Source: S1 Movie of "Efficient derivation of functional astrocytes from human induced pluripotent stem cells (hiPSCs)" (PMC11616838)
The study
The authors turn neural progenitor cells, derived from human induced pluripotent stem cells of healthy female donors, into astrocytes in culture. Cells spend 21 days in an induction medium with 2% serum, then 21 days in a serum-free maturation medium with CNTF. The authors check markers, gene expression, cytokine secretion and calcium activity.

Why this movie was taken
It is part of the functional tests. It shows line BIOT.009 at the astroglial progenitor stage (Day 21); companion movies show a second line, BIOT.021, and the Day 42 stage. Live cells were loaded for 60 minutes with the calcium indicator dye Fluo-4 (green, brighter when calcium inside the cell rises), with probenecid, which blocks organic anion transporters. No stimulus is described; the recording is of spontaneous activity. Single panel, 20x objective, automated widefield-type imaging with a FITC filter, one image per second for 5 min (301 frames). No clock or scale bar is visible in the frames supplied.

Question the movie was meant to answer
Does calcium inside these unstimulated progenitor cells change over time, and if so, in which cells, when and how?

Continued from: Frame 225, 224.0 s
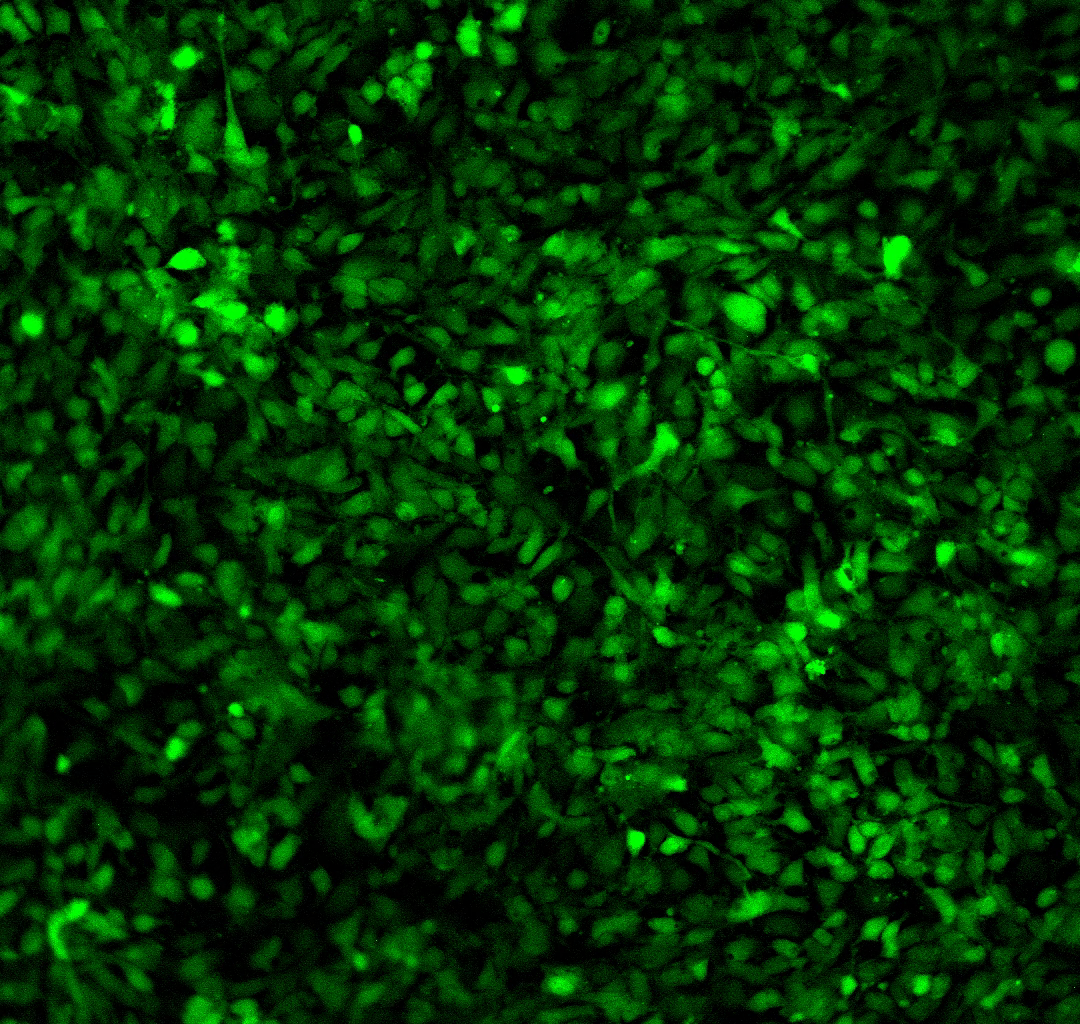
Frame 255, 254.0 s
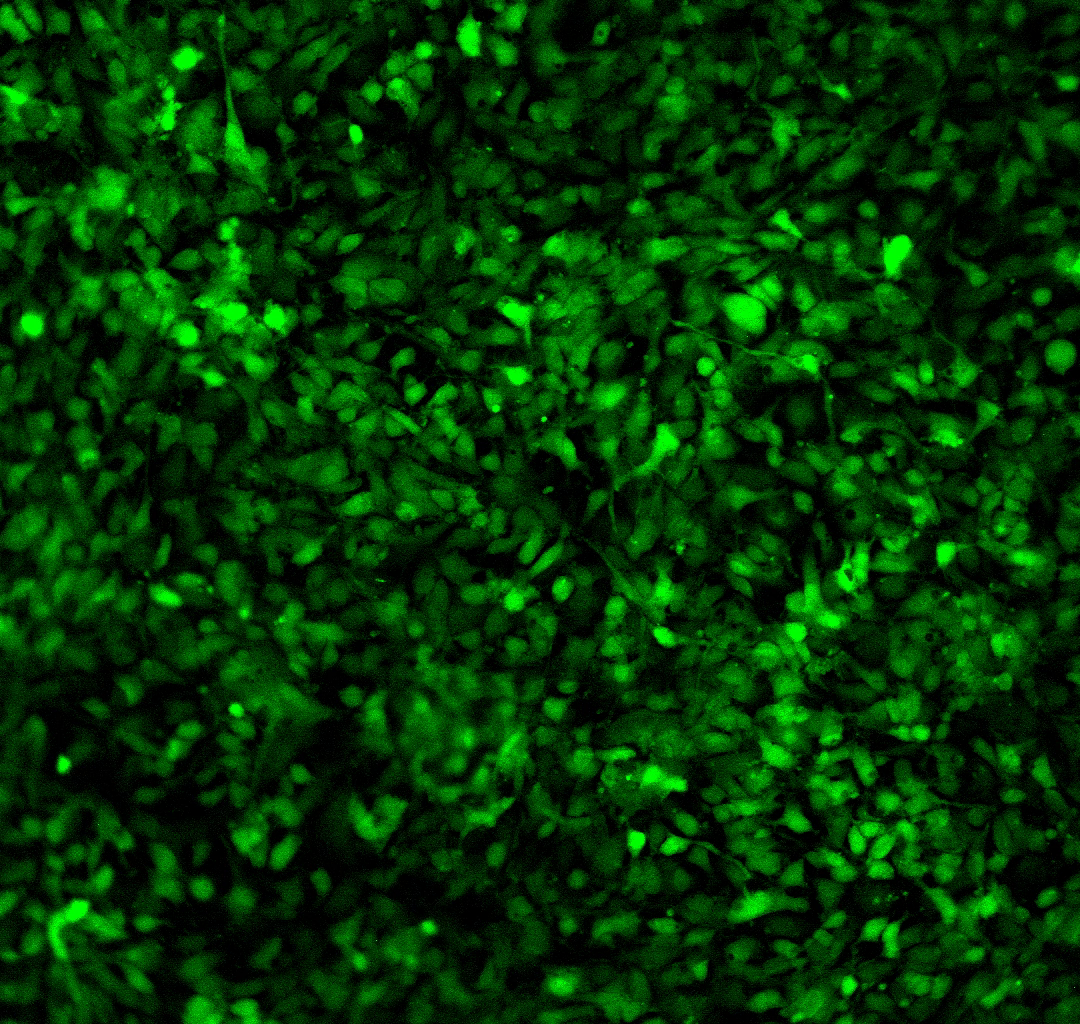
The progenitors keep exchanging calcium activity cell by cell, and some that fired before now fire again. The almond-shaped cell in the dense upper cluster stays at its maximum to about 240 s and returns to baseline by 252 s. Its event is about 50 s wide, while recovery takes about 11 s, as expected when ER release or store-operated entry stops and SERCA and plasma-membrane pumps take over; its peak exceeds the display range, so the flat top may hide a changing level.

As it recovers, the broad cell near the long-process cell, which peaked at 138 s, fires a second time: it crosses half its rise at 234 s and peaks near 245 s, about 110 s after its first rise. Its return to baseline in between implies that its stores refilled and its release channels recovered.

A compact cell below the central gap rises at about 231 s and is still high at 254 s. The angular, process-bearing cell above the gap also rises a second time, within a few seconds at 248-251 s, far faster than its first slow climb.

The ragged, blebbing cell fades by about 247 s and is left as a dim, broken remnant, which favours injury with dye loss over a reversible transient.

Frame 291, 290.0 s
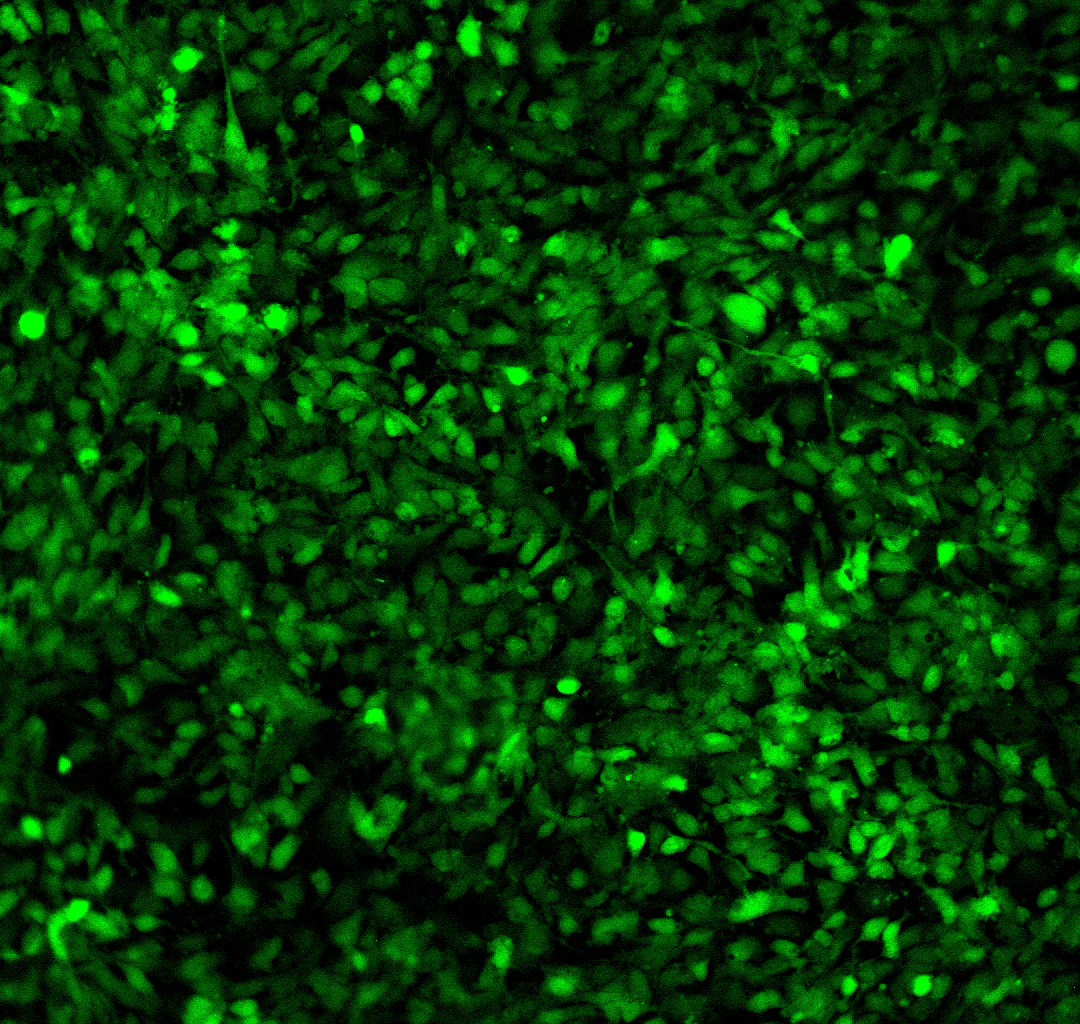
Calcium events keep turning over cell by cell, and repeat firing becomes a clear feature. Beside the branched cell, the same two compact cells that fired near 140 s fire again in the same order: the first crosses half its rise at 259 s and the one closer to the branched cell at 267 s, about 120 s after their first events. The repeated order and short delay, 6 s before and 8 s now, make local coupling more plausible, though two cells sharing one recovery time would look alike. The first is nearly recovered by 290 s, the second about half-way.

The angular, process-bearing cell above the central gap falls from 260 to 271 s, a short event about 17 s wide. The compact cell below the gap recovers by 270 s to about a fifth below its earlier level, as if pumping overshot or dye was lost. The broad cell near the long-process cell completes its second, shorter event by about 274 s.

By 290 s several scattered cells are bright. At least three, in the lower middle of the sheet, near its lower edge and at its far edge, already fired once between 140 and 230 s. Activity thus remains sparse and largely asynchronous, but individual cells can reload and fire again.

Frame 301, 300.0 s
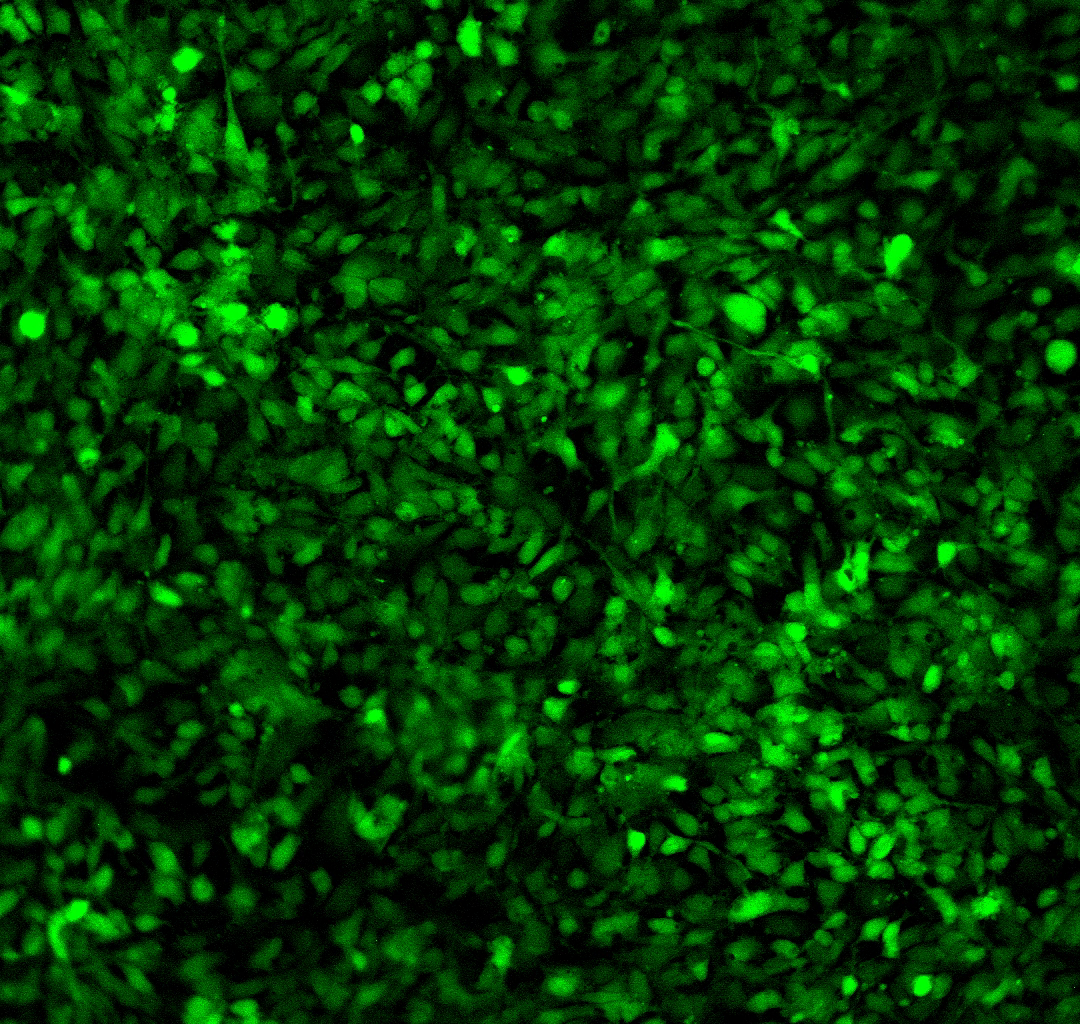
Calcium clearance begins to overtake release in several progenitors that were bright at 290 s, while others are still high. The compact cell closest to the branched cell completes its second recovery by about 295 s. A compact cell in the lower middle of the sheet and a small cell near one side edge have lost only about a quarter to a third of their excess by 300 s while staying in place, as expected at the start of SERCA and plasma-membrane pumping.

An oval cell toward the sheet's far edge, which first fired near 150 s, crosses half of a second rise at about 288 s, peaks at 296 s and is still high at 300 s; its recovery falls outside the recording.

Over five minutes, then, calcium does change without a described stimulus, in a scattered minority of Day 21 cells, with events of unequal length, repeat firing in some cells and no sheet-wide wave. Most cells also end about 30% brighter than at 95 s, so a slow drift in resting calcium, focus or illumination underlies the transients.

Such activity suggests working calcium release and clearance, but does not prove astrocyte identity, since rat neural stem cells also show spontaneous calcium oscillations as they differentiate into neurons (PMC8534573).

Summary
These progenitors hold cytosolic calcium low by pumping it into the ER and out of the cell. Individual cells intermittently let it rise, most likely through IP3-driven ER release, with store-operated entry probably sustaining longer events. From 0 to about 100 s events are few but real: two distant cells fire steeply at 32-37 s, and an angular, process-bearing cell slowly rises to a peak at 94 s. Activity becomes much more frequent after about 100 s. A broad cell in the upper cluster peaks at 138 s together with a cell beneath it, recovers by about 178 s, and fires again at 234 s. From 176 to 254 s, spindle-shaped and almond-shaped cells turn over in dense upper regions while distant cells fire separately. After 255 s, two compact cells beside a branched cell repeat their earlier sequence, and three others fire again at 285-288 s. Most transients recover with the cell in place, as expected from SERCA and plasma-membrane clearance; one ragged cell instead blebs and breaks up. The mechanism is inferred, since no release or pump blocker was used. No sheet-wide wave or shared rhythm appears.

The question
Yes: calcium changes over time in unstimulated Day 21 progenitors, in about 75 detected cells, a scattered minority. Events are typically 15-60 s wide at half height, median about 30 s; rises range from about 2 s in the earliest events to a slow creep with a steep final climb. The best evidence is the broad cell, which crosses half its rise at 124 s, recovers by about 178 s and fires again at 234 s, and the almond-shaped cell, which is high from about 195 to 246 s. Near neighbours did not fire together detectably more often than expected from their timing by chance, although a few small groups did, so the movie shows mainly cell-by-cell transients, not the calcium waves named in the companion movies' titles. It gives no cell identity or calcium source, and Fluo-4 brightness gives no absolute concentration.

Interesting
First, activity increases: about eight detected rises begin in the first 90 s, against about 40 between 120 and 210 s. The companion movies of line BIOT.021 and of Day 42 cells also begin with relatively few events, which suggests a cause shared by the recordings, such as recovery from handling or the excitation light. In human Müller glial cells loaded with Fluo-4, repeated 480 nm pulses, one per second, evoked calcium transients (PMC3209432). Most cells here also end about 30% brighter than at 95 s. I am fairly sure of both increases, not of their cause; lower light, a longer dark rest and a calcium-insensitive reference dye would test it.

Second, event durations differ several-fold, even within one cell: a compact cell beside the branched cell is raised for about 58 s the first time and 24 s the second. Duration is therefore not simply a fixed mark of cell type. In striatal neurons, blocking store-operated channels strongly reduced the frequency of slow spontaneous oscillations (PMC6927941), so entry may govern reloading here too. That is a guess; thapsigargin, an Orai blocker and calcium-free medium would test it.

Third, single cells fire repeatedly. Six well-resolved cells do so after about 105-145 s, including a rounded cell near the lower edge at 181 and 285 s. Confidence is high that they repeat, because the same cells return toward baseline in between and position shifts by only about one pixel. Whether they keep a regular period is unknown, because five minutes holds only two events in each; longer recordings would tell.

